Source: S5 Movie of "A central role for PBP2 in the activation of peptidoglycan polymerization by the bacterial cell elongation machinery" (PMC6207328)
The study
The authors use genetics, biochemistry and microscopy to study how the Rod system, the protein machinery that builds cell wall during elongation of the rod-shaped bacterium Escherichia coli, is regulated. Its parts include the actin-like protein MreB, the glycan polymerase RodA and the crosslinking enzyme PBP2.

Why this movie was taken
It is the wild-type (normal PBP2) reference, strain JAB593, for comparison with a separate movie of cells carrying a PBP2 variant. Living cells are filmed by SIM-TIRF, a super-resolution method that lights only a thin layer (about 200 nm) next to the coverslip. Green (pseudocolour) is MreB carrying an internal mNeonGreen tag, made from the native locus. White appears to be the contrast-adjusted phase-contrast image, which shows the cell outlines. Single panel, 37°C. The methods give one frame per second for 1 to 2 min; the file has 61 frames, so about 1 min if every frame was kept. No clock or scale bar is printed.

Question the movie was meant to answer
How is the MreB signal arranged at the surface of wild-type cells, and does it change over time, and if so how?

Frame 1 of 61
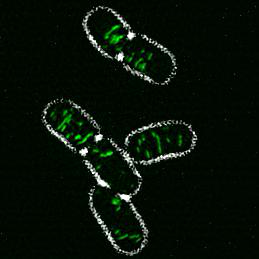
These *E. coli* cells elongate by inserting new peptidoglycan into their side walls through the Rod system. In other work, MreB polymerises into short antiparallel double filaments on the inner face of the cytoplasmic membrane. These bind along the direction of greatest curvature and so orient RodA, which polymerises glycan strands, and PBP2, which crosslinks them (PMC5854468). Wall synthesis itself is known to push the assemblies around the circumference, so MreB-mNeonGreen movement reports indirectly on active Rod complexes. This wild-type movie asks how MreB is arranged and whether it moves when PBP2 is normal.

At this moment MreB forms many separate patches and short filaments rather than one continuous helix. The longer ones run roughly across the cell's long axis, most clearly in the undivided cell, where one spans nearly two thirds of the width, almost all that TIRF can show of a curved surface. Most polar caps hold little MreB, as expected if elongation is confined to the cylinder, though TIRF also loses membrane that curves away from the coverslip. Several cells are pinched at a division site, and in some MreB lies close beside the constriction. Density differs between cells and daughter halves; the half beside the lower junction is nearly empty, perhaps from uneven contact with the coverslip. A single frame cannot show motion.

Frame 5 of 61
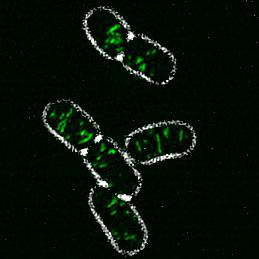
MreB assemblies are moving around the cell circumference on this surface within about 4 s, while the cell outlines stay put, so drift or growth of whole cells cannot explain the change. In the undivided cell, a patch appears near one side wall and lengthens inward, while another near the opposite wall slips toward the edge and dims. The long filament between them keeps almost the same position along the cell axis, but one of its ends draws about 100 nm away from a side wall (cell width taken as 1 µm), the first sign that it is sliding crosswise. In the neighbouring dividing cell, a patch near one wall travels inward and stretches crosswise at roughly 40 nm/s.

Such transverse motion is what active Rod complexes would produce as RodA and PBP2 add glycan strands around the cylinder. Patches appearing or fading at the sides may simply be entering or leaving the thin TIRF layer. Not everything translates, though: beside the lower junction a compact patch becomes an oblique rod, perhaps overlapping filaments separating, reorienting or remodelling.

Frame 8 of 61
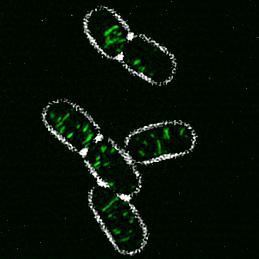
MreB filaments in the same cell are moving in opposite directions around the circumference, so the cell is not simply rolling. In the undivided cell, the long central filament and its neighbour to the left slip toward one side wall, while the filament nearest the right-hand pole shifts toward the other. The central filament's trailing end retreats about 150 nm in 3 s (1 µm width assumed) while its front reaches the limit of the imaged strip, as a filament leaving the TIRF layer would. This fits independent Rod complexes, each probably driven by its own glycan synthesis.

Beside the lower junction, the oblique rod becomes a thin, straight filament. Its free end advances about 150–200 nm in 3 s, while its other end stays against the constriction. This favours a filament sliding in from the curved side, or lengthening, over simple reorientation.

Other assemblies leave. In the initially sparser daughter of the uppermost pair, a patch drifts to one side wall and fades while another moves toward the opposite wall, so exit from the TIRF layer explains their loss better than disassembly. In the dividing cell on the left, long signals resolve into separate streaks, probably as overlapping filaments move apart.

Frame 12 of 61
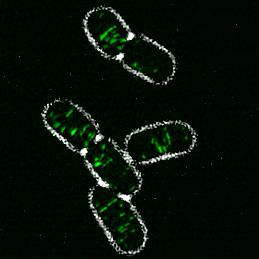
MreB filaments keep sweeping around the circumference, and the long filament now seen in the undivided cell is not the earlier central one. It grew out of the short, thick patch by the opposite wall. Its inner end advanced roughly 100–150 nm in 4 s (about 1 µm cell width assumed) while its other end stayed near the wall, as expected if more of it is sliding onto the imaged surface, though polymerisation could look the same. Beside it, the old central filament and a newly visible segment briefly join into a curve, then form a V, so crowded filaments probably meet and separate without becoming one stable structure. The left-hand cell gives a clearer test: one short filament moves off a side wall with its front and rear advancing together at about 40 nm/s, so the whole assembly translates.

Beside the lower junction, the thin filament now crosses almost the whole imaged strip; its free end gains only about 50 nm and it dims. In the sparser daughter of the uppermost pair, a remaining patch drifts toward the side wall as it fades, making exit from the TIRF layer likelier for that patch than abrupt disassembly. Its sister keeps dense transverse filaments.

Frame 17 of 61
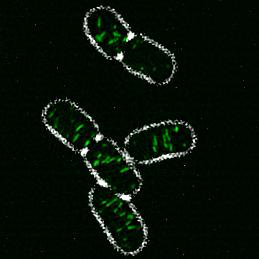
MreB filaments continue to cross the imaged surface, some larger structures separate into shorter pieces, and roughly half of the pattern is replaced within 5 s. In the left-hand cell, the short filament followed earlier passes the midline and nears the opposite wall, both ends moving together at about 40 nm/s (1 µm width assumed); a short filament in the lower cell crosses in the same way. Translation at steady length favours Rod-driven sliding over growth at one end. In the middle cell, a filament appears by one side wall in the half that had been nearly empty. It brightens over about 4 s and lengthens inward only slightly, consistent with a Rod complex carrying it into the TIRF layer, although local polymerisation is also possible. That half is therefore within imaging range, which weakens my earlier suggestion that poor coverslip contact explained its emptiness.

Meanwhile the sparser upper daughter becomes almost empty as its last patch fades beside a wall. In the lower cell, the long thin filament opens a gap in its middle and gives way to several short, roughly parallel streaks. It may have been short filaments aligned or overlapping, although severing or partial loss could look similar. The undivided cell's V opens into separate transverse filaments, supporting transient crowding rather than stable fusion. In the denser upper daughter, a filament near the polar cap lies obliquely, perhaps because end curvature constrains its orientation less than the cylinder does.

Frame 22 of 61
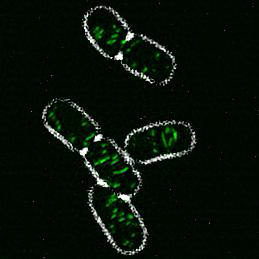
MreB assemblies keep crossing the cylinder on independent tracks, and sparse regions refill. In the middle cell, the filament that entered by one side wall lengthens steadily as its inner end advances roughly 120 nm in 5 s (about 1 µm cell width assumed), while its outer end stays near the wall. This again fits a Rod-driven filament sliding into the TIRF layer, with polymerisation still possible. Nearby, a patch by the opposite wall and a crosswise streak line up into one long signal, so some apparent long filaments are probably several short ones placed end to end.

In the undivided cell, a patch at the side wall extends inward and tilts against its neighbour, making a narrow loop; crossing or closely spaced filaments explain this better than a true ring. A third filament beside them thins to spots.

The sparser upper daughter stays nearly empty for about 2 s, then regains several patches within about 3 s. Most return close to one of the two side walls, with another beside the constriction, as expected if new filaments are sliding round into the TIRF layer from both sides. Assembly near the edges remains possible, but a sudden change in coverslip contact should have brightened the middle as well.

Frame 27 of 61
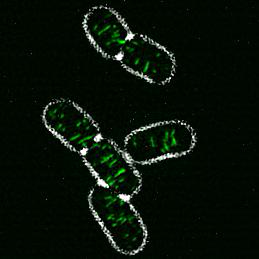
MreB keeps sliding around the circumference while crowded assemblies sort into separate, roughly parallel transverse filaments. In the undivided cell, the narrow loop opens into neighbouring crosswise strands within about 2–4 s, supporting overlap rather than a true ring. The spots beside it become a thin transverse filament, perhaps as short pieces align or polymerise.

In the sparser upper daughter, two of the returning patches near one side wall lengthen inward into crosswise filaments, as expected if more of each is sliding onto the imaged surface. The emptier half of the left-hand cell gains patches, one of them moving inward from a side wall at about 40 nm/s (1 µm width assumed).

In the middle cell, the long end-to-end signal breaks into shorter streaks. The long filament in the other half thickens as its outer end leaves the side wall by about 100 nm and its inner end moves further in, so it too is sliding as a unit, perhaps joined by a neighbour. By contrast, a bright MreB spot at the upper pair's constriction stays within about 50 nm of one place from its arrival, so this assembly may be paused or held by local geometry; the movie cannot show whether it serves division.

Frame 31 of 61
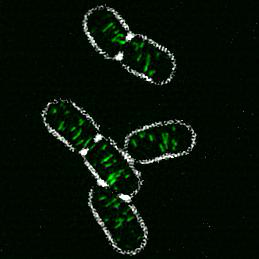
MreB filaments on neighbouring tracks now converge into dense local groups while other stretches of the cylinder thin out, with no lasting fusion. In the middle cell, the thick filament breaks up as its signal shifts toward the opposite side wall. It joins patches already there into a crowded transverse cluster, so both sliding and new arrivals probably contribute. In that cell's other half, two parallel filaments keep nearly the same place, showing again that complexes move independently. In the lower cell, mid-body patches draw into one compact group for 1–2 s, then spread into a branched pattern, as passing filaments would.

In the initially sparser upper daughter, a short filament roughly doubles in length across the cell, by polymerisation, sliding, or alignment with another piece. On its sister's side, the bright assembly at the constriction keeps its place and loses only a little brightness, while a neighbouring filament arrives beside it and makes a hook. Its stillness while neighbours move supports a paused or locally held assembly.

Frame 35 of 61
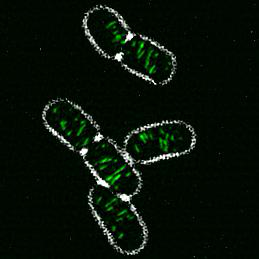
Crowded MreB assemblies come apart into parallel transverse filaments, as expected if they share a circumferential orientation but move on separate tracks. In the middle cell, the dense cluster resolves within about 2 s into a long filament spanning roughly half the width, with a shorter one beside it. The long filament's inner end then reaches toward the opposite wall. Cluster members sliding at different rates, or lining up end to end, explain this better than one new polymer growing.

In the undivided cell, the parallel filaments nearest the far pole hold position for about 3 s, then look fragmented, while a patch near the other pole lengthens and slips toward one side wall.

In the lower cell, the branched pattern becomes separate short streaks within a second or two, supporting overlap. In the upper pair, the initially denser daughter's hook splits into patches, so the hook was probably an overlap, and a neighbouring filament slides toward the side wall. The spot at the constriction stays where it was but dims. The initially sparser daughter has meanwhile filled with crosswise filaments and now holds at least as much MreB as its sister.

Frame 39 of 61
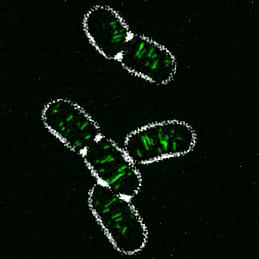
MreB filaments on neighbouring tracks keep moving independently around the cylinder. In the middle cell, the long filament parts in the middle within about 2 s: one piece stays by the far wall and a patch by the near wall fades. Its apparent rear moves faster than any filament slides here, so end-to-end pieces separating, or partial loss, fit better than one filament crossing whole. The filament beside it does advance, its front gaining about 170 nm toward the far wall in 4 s (1 µm width assumed) while its rear hardly moves.

The lower cell shows opposing motion: a mid-body streak shifts steadily toward one side wall at roughly 40 nm/s, a parallel one beside it moves little, and a patch nearer the free pole travels the other way at a similar speed, as independently driven Rod complexes would.

In the undivided cell, one cluster opens into parallel filaments, while another condenses and then branches, more likely transient overlap than new polymerisation. In the initially denser upper daughter, the spot that had kept its place at the constriction disappears within about a second, without moving off, which suggests release or disassembly. The MreB left there lies in short transverse filaments beside the constriction.

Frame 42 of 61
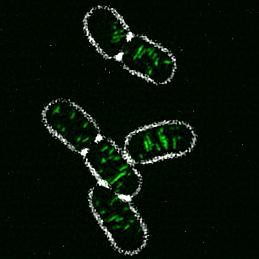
MreB assemblies move at very different rates in the same cells, as expected if each Rod complex depends on its own local glycan synthesis. In the middle cell, the long filament nearest the lower junction barely shifts over 3 s, after its front had been advancing; this filament may be paused or slow. In other work, single PBP2 molecules in *E. coli* also switch between immobile and persistently moving states (PMC7089770). In that cell's other half, a thick streak splits into two pieces within 1–2 s and short filaments appear beside the upper constriction, by overlap separating, arrival or assembly.

In the lower cell, the thin filament by the junction shortens toward the constriction and dims, through sliding out of the TIRF layer or disassembly, while the parallel mid-body streaks merge into an irregular group. The undivided cell's branched cluster draws into a thick transverse band, again favouring overlap.

The two upper daughters have exchanged roles. In the initially sparser one, now the denser, spots near the polar cap become an oblique streak, supporting weaker orientation where the cylinder ends. Other filaments there line up into an arc beside a transverse streak, and the arc is still present at the end of the interval. In its sister, MreB has thinned to a cluster beside the constriction.

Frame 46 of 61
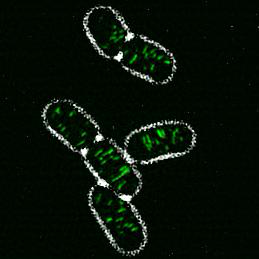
MreB filaments that had slowed start moving again. In the middle cell, the long filament nearest the lower junction resumes its crossing: its front reaches the far side wall, its brightest part shifts about 250 nm in 4 s and its rear recedes about 100 nm (1 µm width assumed), so the pause was temporary. Part of the brightening at the wall probably comes from a shorter piece already parked beside it. Near the upper constriction, patches become parallel transverse filaments, through sliding in, alignment or polymerisation.

In the undivided cell, the thick transverse band splits within about 2 s; its bright part remains near one side wall while the other piece thins and fades. The band's inner end recedes roughly 300 nm in 4 s, faster than the sliding measured elsewhere. This favours overlapping filaments separating, with partial loss, over one filament sliding whole. Of the pair nearest the middle cell, one strand holds its place and the other slides about 100 nm.

In the lower cell, a crosswise streak shortens to a compact patch as another patch shifts toward the opposite wall, and the thin filament by the junction vanishes. In the initially sparser upper daughter, the arc resolves into short streaks, so it was probably an overlap, while the transverse streak beside the constriction slides bodily toward one side wall and a neighbour slides toward the other.

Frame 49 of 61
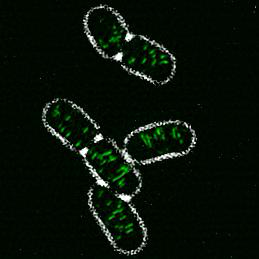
MreB filaments in the lower cell line up into a ladder of parallel crosswise streaks within about 3 s, as expected if curvature gives them one orientation while each Rod complex moves on its own track. A compact patch by one side wall stretches inward, while a neighbouring streak lengthens toward that same wall. This fits sliding from opposite sides, although end-to-end alignment or polymerisation could contribute. The rungs lie only about 120–170 nm apart (1 µm width assumed), near the SIM limit, so the faintest may be reconstruction fringes.

The middle cell's long filament keeps its place now that its front has reached the far wall, so it is probably paused. In the undivided cell, the two strands nearest the middle cell are not equally still: the outer one slides about 110 nm toward one side wall in 3 s while its partner shifts less, drawing the pair into a V. In the same cell, the bright remnant of the split band stays by the side wall for about 2 s, then breaks into dimmer pieces without clear travel; partial disassembly or separating overlaps explain this better than sliding. Spots nearer its far pole align into a transverse filament, then separate again.

Near the middle cell's upper constriction, parallel filaments crowd into a branched group, probably another temporary overlap.

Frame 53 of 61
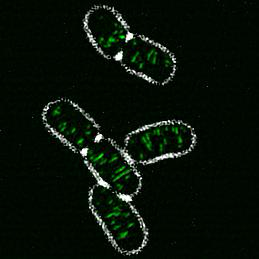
MreB filaments that looked fused in the middle cell separate into parallel transverse tracks, which fits crowding of independent assemblies. The thickened part of its long filament resolves over about 3 s into two neighbours roughly 150 nm apart (1 µm width assumed), close to what SIM can separate, so slight shifts could merge or split them. Both stay almost in place, so this part of the wall looks paused or slow. Near the upper constriction, the branched group opens into parallel filaments within about 1 s, supporting a temporary overlap, and a crosswise streak there slides toward one side wall.

The lower cell's ladder does not last. Its mid-body rungs merge, then reform as a longer crosswise streak. Nearer the free pole, the signal shifts away from one side wall and condenses into a thick patch, by sliding, overlap or both.

In the undivided cell, the V-shaped pair persists and shifts less than 100 nm, while short filaments appear elsewhere, including near the opposite wall, by arrival or assembly. The initially denser upper daughter again gathers MreB beside its constriction, so that site is revisited rather than permanently occupied.

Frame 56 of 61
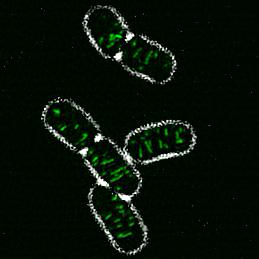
MreB filaments keep redistributing by sliding and sorting, and slow tracks can speed up or change direction. In the undivided cell, the V-shaped pair nearest the middle cell narrows into a slanted filament and its signal moves toward one side wall within 3 s, the opposite way to the outer strand's earlier slide. This could be one complex reversing, or strands on neighbouring tracks passing each other. Beside it, a short filament near that same wall lengthens inward, as if entering the TIRF layer, though polymerisation is possible.

In the lower cell, the long mid-body streak breaks into short pieces within about 1 s, so it was probably an end-to-end alignment. The thick patch nearer the free pole draws out into a thin crosswise filament, and MreB appears beside the lower junction, by arrival or assembly. The middle cell's parallel pair stays in place but looks more broken, probably as short pieces separate. In the initially denser upper daughter, patches near the constriction join into a branched group, probably another overlap.

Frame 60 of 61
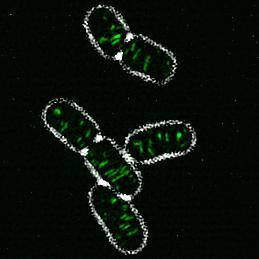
MreB filaments are still sliding and sorting at the end of the movie, so arrangement and motion have persisted for about a minute without settling into a fixed pattern. In the middle cell, the short filament nearest the upper constriction shifts steadily toward one side wall at roughly 25–30 nm/s (1 µm width assumed). It moves as a whole, as a Rod complex driven by glycan synthesis would. In the parallel group nearest the lower junction, the longest filament stays in place while a neighbouring strand shifts toward that same wall and further strands appear, by arrival, assembly or separating overlaps.

In the lower cell, several streaks move toward the same side wall while a patch by the other wall fades, so neighbours sometimes share a direction, perhaps by chance. By contrast, a patch in the left-hand cell's polar cap does not travel; it has stayed in this region since the start, shifting only by about 120 nm near 26 s, as might be expected where end curvature gives filaments no preferred direction.

The initially denser upper daughter's branched group resolves into closely spaced transverse filaments, which suggests overlap, although brief contact is possible. In the undivided cell, a curved structure near the far pole condenses into a compact spot within about 2 s, while a filament and patch near the other pole form a hook. Both probably reflect crowding, although filament remodelling is possible.

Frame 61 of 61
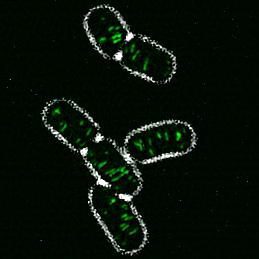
The Rod system changes little in this last second, as expected: at the 25–50 nm/s measured earlier, an MreB filament would slide only a few tens of nanometres, too little to tell reliably from flicker. Most transverse filaments therefore keep their places, including the long one in the middle cell's parallel group.

The visible changes are in crowded assemblies. In the undivided cell, the hook becomes a Y and the compact spot near the far pole lengthens slightly crosswise. In the initially denser upper daughter, the parallel filaments beside the constriction look bridged again; closely spaced filaments near the SIM limit are the likeliest cause, but brief contacts or remodelling are possible.

Over the whole movie, wild-type MreB forms discrete, mostly transverse filaments that slide independently around the cylinder in both directions, some crossing the whole imaged strip and some pausing. This fits many Rod complexes building wall locally, although synthesis itself is not imaged.

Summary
*E. coli* builds its side wall with many separate Rod complexes. In other work, MreB filaments align around the circumference and orient RodA and PBP2, whose glycan synthesis moves the whole assembly (PMC5854468).

At 0 s, MreB forms discrete patches and short, mostly transverse filaments. By 4–7 s some are moving across the cylinder, in opposite directions within one cell, so whole-cell rolling cannot explain them. From about 5 to 21 s a short filament in the left-hand cell crosses the whole imaged strip, front and rear moving together. By 16 s the pattern has largely turned over, and the initially sparser daughter of the upper pair is nearly empty; by 34 s it carries several crosswise filaments, and soon afterwards its sister thins to a cluster beside the constriction. In the middle cell, a long filament slides in from one side wall at about 28 s, pauses at 35–41 s, moves on to the far wall by about 47 s and stays there. The lower cell forms a ladder of streaks at about 48 s, which soon breaks up. The same kind of pattern is present at 60 s.

Filaments that could be followed moved at roughly 25–50 nm/s, assuming a 1 µm wide cell and one frame per second; 10–40 nm/s is expected for *E. coli* Rod complexes (PMC7089770). Crowded assemblies often merged and separated, probably through overlap near the SIM limit.

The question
MreB is arranged as separate patches and short filaments, mostly transverse to the long axis, with no continuous helix and little signal at most poles. The arrangement changes within seconds: filaments slide around the circumference in both directions, enter and leave the TIRF layer beside the side walls, and separate or regroup, while some barely move.

The movie answers the arrangement clearly (frames 1, 17, 35, 49 and 61) and the sliding clearly: several short filaments cross most of the imaged strip at nearly constant length (left-hand cell, frames 6–22; lower cell, frames 6–20; upper pair, frames 40–54), which growth at one end would not produce. It answers the cause only partly, because wall synthesis is not imaged, and in crowded places sliding, polymerisation and alignment can still look alike. Any effect of the PBP2 variant needs the companion movie.

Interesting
1. One upper daughter nearly empties by 16 s and is well populated by 34 s, while its sister thins later, so MreB density is not a fixed property of either. The patches leave beside both side walls and new ones appear mostly there too, so uneven numbers of filaments sliding out and in are the likeliest cause. Confidence is high for the change and moderate for the cause. A uniform membrane dye imaged alongside MreB would rule out changing coverslip contact.

2. Some filaments pause and then move on. The middle cell's long filament does so at 35–41 s, then rests again by the far wall while neighbours slide. In other work, PBP2 molecules switch between immobile and persistently moving states (PMC7089770), so a Rod complex may stop when synthesis stalls. Confidence is moderate, because neighbouring strands overlap. Two-colour tracking with RodA or PBP2, and mecillinam to inhibit PBP2, would test this.

3. The assemblies that stay longest lie away from the open cylinder: a patch in the left-hand cell's polar cap remains all minute, and a bright spot at the upper pair's constriction holds one place from about 22 to 36 s, then vanishes. Later MreB gathers beside that constriction again (frames 53 and 61). End curvature may give filaments no direction to run; at the constriction, the reported FtsZ-dependent localisation of MreB to division sites (PMC6946637) is another possibility. Confidence is low, with few sites. Labelling FtsZ and new wall (fluorescent D-amino acids) in many cells would test it.

